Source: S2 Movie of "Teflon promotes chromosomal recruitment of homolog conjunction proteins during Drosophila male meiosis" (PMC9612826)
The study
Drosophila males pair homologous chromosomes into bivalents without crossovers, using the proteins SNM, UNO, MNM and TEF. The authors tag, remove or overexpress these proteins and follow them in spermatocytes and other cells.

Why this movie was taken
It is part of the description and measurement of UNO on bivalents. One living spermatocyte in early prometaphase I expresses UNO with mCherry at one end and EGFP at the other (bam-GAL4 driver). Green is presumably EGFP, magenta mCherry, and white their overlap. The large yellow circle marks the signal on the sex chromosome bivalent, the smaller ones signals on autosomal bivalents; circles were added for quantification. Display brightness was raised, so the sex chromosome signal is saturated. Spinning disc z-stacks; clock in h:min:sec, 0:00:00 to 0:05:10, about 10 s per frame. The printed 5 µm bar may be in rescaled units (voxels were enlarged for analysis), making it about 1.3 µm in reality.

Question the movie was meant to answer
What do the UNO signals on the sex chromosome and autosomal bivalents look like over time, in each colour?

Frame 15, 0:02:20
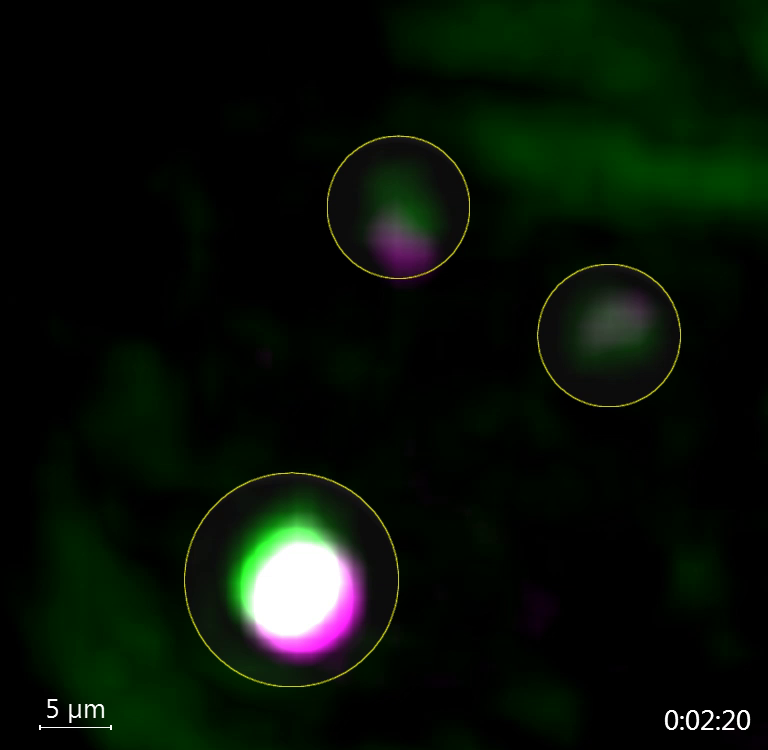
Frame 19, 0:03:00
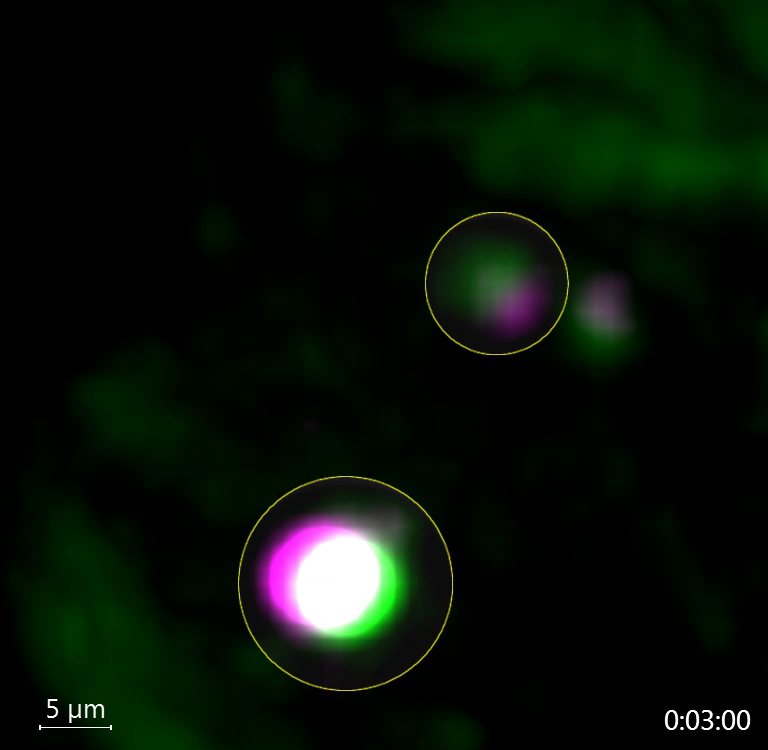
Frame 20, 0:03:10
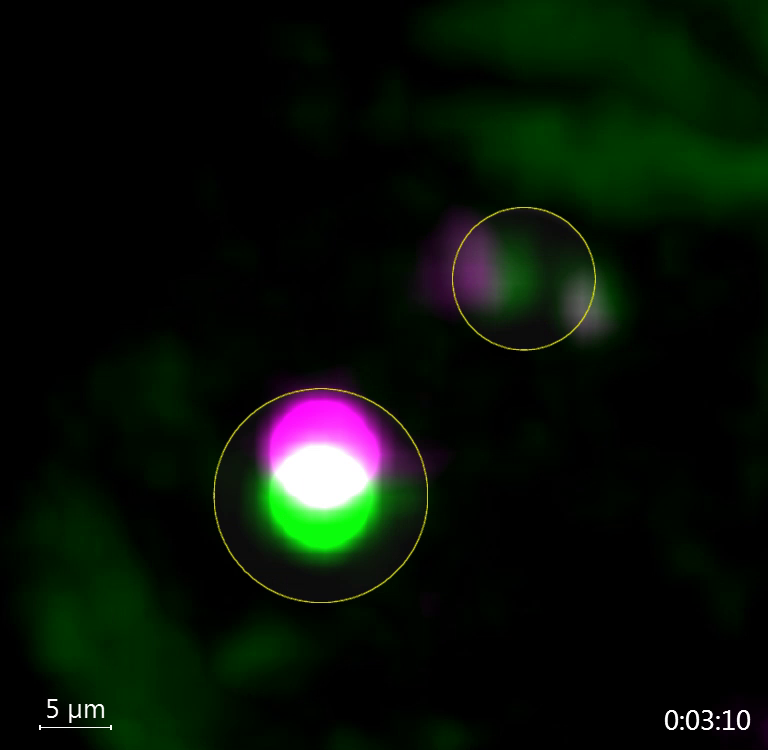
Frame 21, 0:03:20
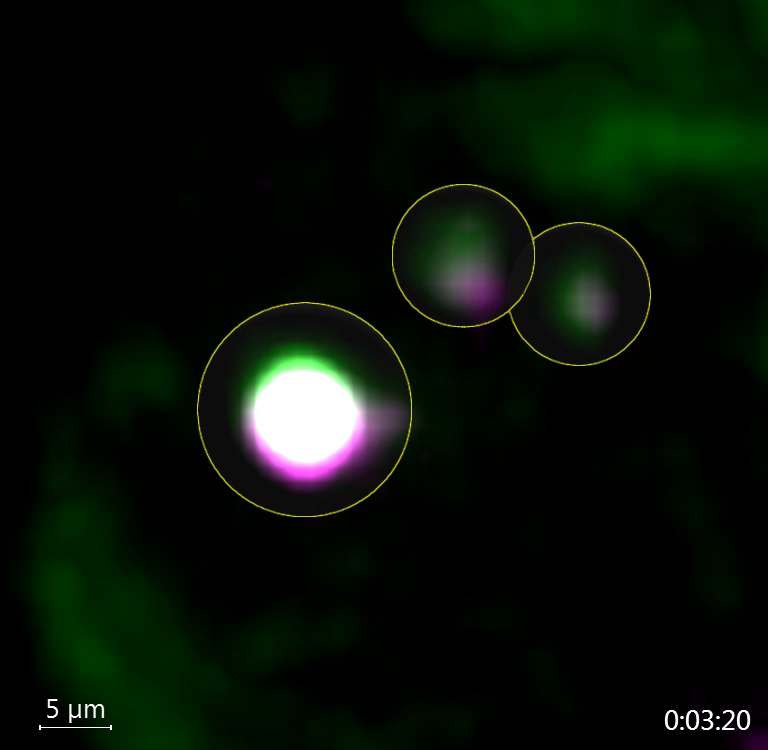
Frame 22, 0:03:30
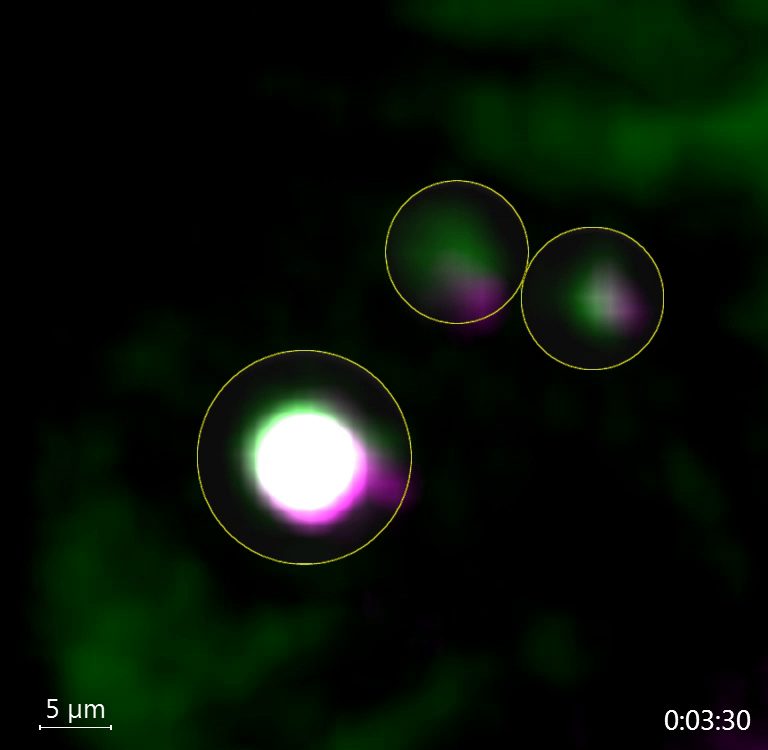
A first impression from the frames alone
Sex bivalent appears to spin alone first, then reverses and turns with the autosomes. From frame 14 to about frame 24 the small site swings roughly 120-130° around the main UNO body. Over the same period the directions from the sex bivalent to the autosomes fluctuate without a matching net turn. After frame 24-25 the small site reverses and comes back roughly 30-40°, while both autosomes swing about 45-55° in that same reversed sense. The notes report the swing and the late group turn, but not the reversal or the change from uncoupled to coupled turning. Inference: before stable attachment the sex bivalent may rotate freely under one-sided pulls, then become locked to a turning spindle. The other reading is that the small site moved over the body independently.

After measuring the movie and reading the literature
Small spot circling XY is chromosome 4
In this one cell, the small spot that swings around the big sex-chromosome dot is labelled by the authors as the separate chromosome 4 pair, so its swing and return cannot be read as the sex chromosomes spinning and then locking to the spindle.

What cannot be tested comes first: this one cell has no centromere, DNA or tubulin label and the movie is a projection, so how the sex bivalent is oriented, and what pulls on it, is not measured.

In Drosophila spermatocytes the X and Y are held together at a very bright dot of UNO; the autosomal pairs carry much weaker dots. Here a small faint site sits at the edge of the bright dot. The first reader took it as part of the sex bivalent and read its motion as XY spinning freely, then turning with the autosomes.

The motion is real, in one cell and both colours. The site stays near 100 degrees until about frame 16, reaches about 0 by frame 20 and about -36 at frame 24 (net -124 from frame 14), then returns by about 33. The directions to the two autosomes change little up to frame 24, then turn by about +45.

The change to coupled turning is not established. Most of the return falls in frames 24-27, when one autosome's direction barely changes (+2.5); that direction turns mainly later, when the site moves only +7. Against my reading, the line joining the autosomes turns +46.5 in frames 24-27, together with the site (step correlation +0.88, six steps). A brief shared turn is possible. It was not the whole cell: the cytoplasm fits best at -2 to -4 degrees, and the same method recovers known turns of 20 and 44 degrees as 12 and 44. Bearings also shift because the XY body jumps 175 pixels in frames 19-21, overtaking the site.

The site's identity decides the interpretation. Figure 3E prints a still that matches frame 23 and labels this bump '4', the chromosome 4 bivalent. Methods state that chromosome 4 usually stays close to the sex chromosomes in early meiosis I. The nearest data on position find it beside XY in 72.1% of late spermatocytes, yet separate in prometaphase.

One of three other movies opened gives a test, in one tef mutant cell with marked centromeres. Chromosome 4 swings 143 degrees around the XY dot while the XY centromere axis turns 52 and the chromatin axis -14; taken from the first frame, the figures are 132, 89 and -17. Chromosome 4 thus moves relative to XY, though part of the swing may be shared. The other two movies could not test it.

Bivalents jumping individually before stable attachment is published (PMC5957430). Only the angle trace in one cell is left as new. A loose tie between chromosome 4 and XY remains possible but unsupported. I judge this ordinary.

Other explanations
1) Sex bivalent spins as a rigid unit carrying a second XY UNO site, then locks to the spindle (first reader). For: net late signs match; Aa-Ab line turns with the return. Against: authors' label '4'; Aa and Ab bearings turn mostly later. Body is nearly round after f14, so it gives no orientation for or against. About 0.05. A weaker form, in which XY turns and carries chr4 part of the way, is not excluded (S1 centromere axis): about 0.25.
2) Spindle or whole-cell turn after f24. For: site, Aa, Ab and Aa-Ab line all turn positive. Against: cytoplasm rotation -2 to -4 deg with a working control, which argues against a whole-cell turn. A turn of spindle and chromosomes alone is not tested. About 0.25 as a contributor.
3) Tilt in depth. Not testable on a projection. About 0.2 as a contributor.
4) Colour offset artefact. Red and green bodies are offset by up to 45 px, but each colour against its own body gives the same swing. About 0.02.

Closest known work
Nearest: PMC5957430 (opened). Tracks all eight kinetochores, assigned to XY, 2, 3 and 4, with angles to the spindle axis. Constellation kept about 5 min after envelope breakdown with limited concerted motion, then broken by rapid single-kinetochore jumps; one re-orientation event in each of 5 cells. Same: bivalents move individually before stable bi-orientation. Differs: kinetochore markers; angle of chr4 about XY not plotted in the passages read. Left as new: only that angle trace in one cell.
PMC9612826 (source, opened): same spot labelled chr4; no angular analysis.
PMC9359577 (opened): chr4 closely associated with XY territory in 72.1% of late spermatocytes; separate bivalents in prometaphase I. Explains the neighbour, not the swing.
PMC6538143 (opened): one strong MNM/SNM dot on XY, weak autosomal signals, three large and one small bivalent.
PMC7529252 (opened): one bright UNO dot on XY, weak autosomal dots.

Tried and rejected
Body long axis as orientation marker: mostly 1.02-1.14 after f14, too round. Automatic peak finder for autosomes: false or missed peaks in early frames, replaced by seeded tracking. Small-site tracking in f28-29 failed and was excluded. Cytoplasm registration: validated on known turns, error up to 8 deg. S4 at high gain: small site not resolved. S5 at high gain: dots without identity, too slow.

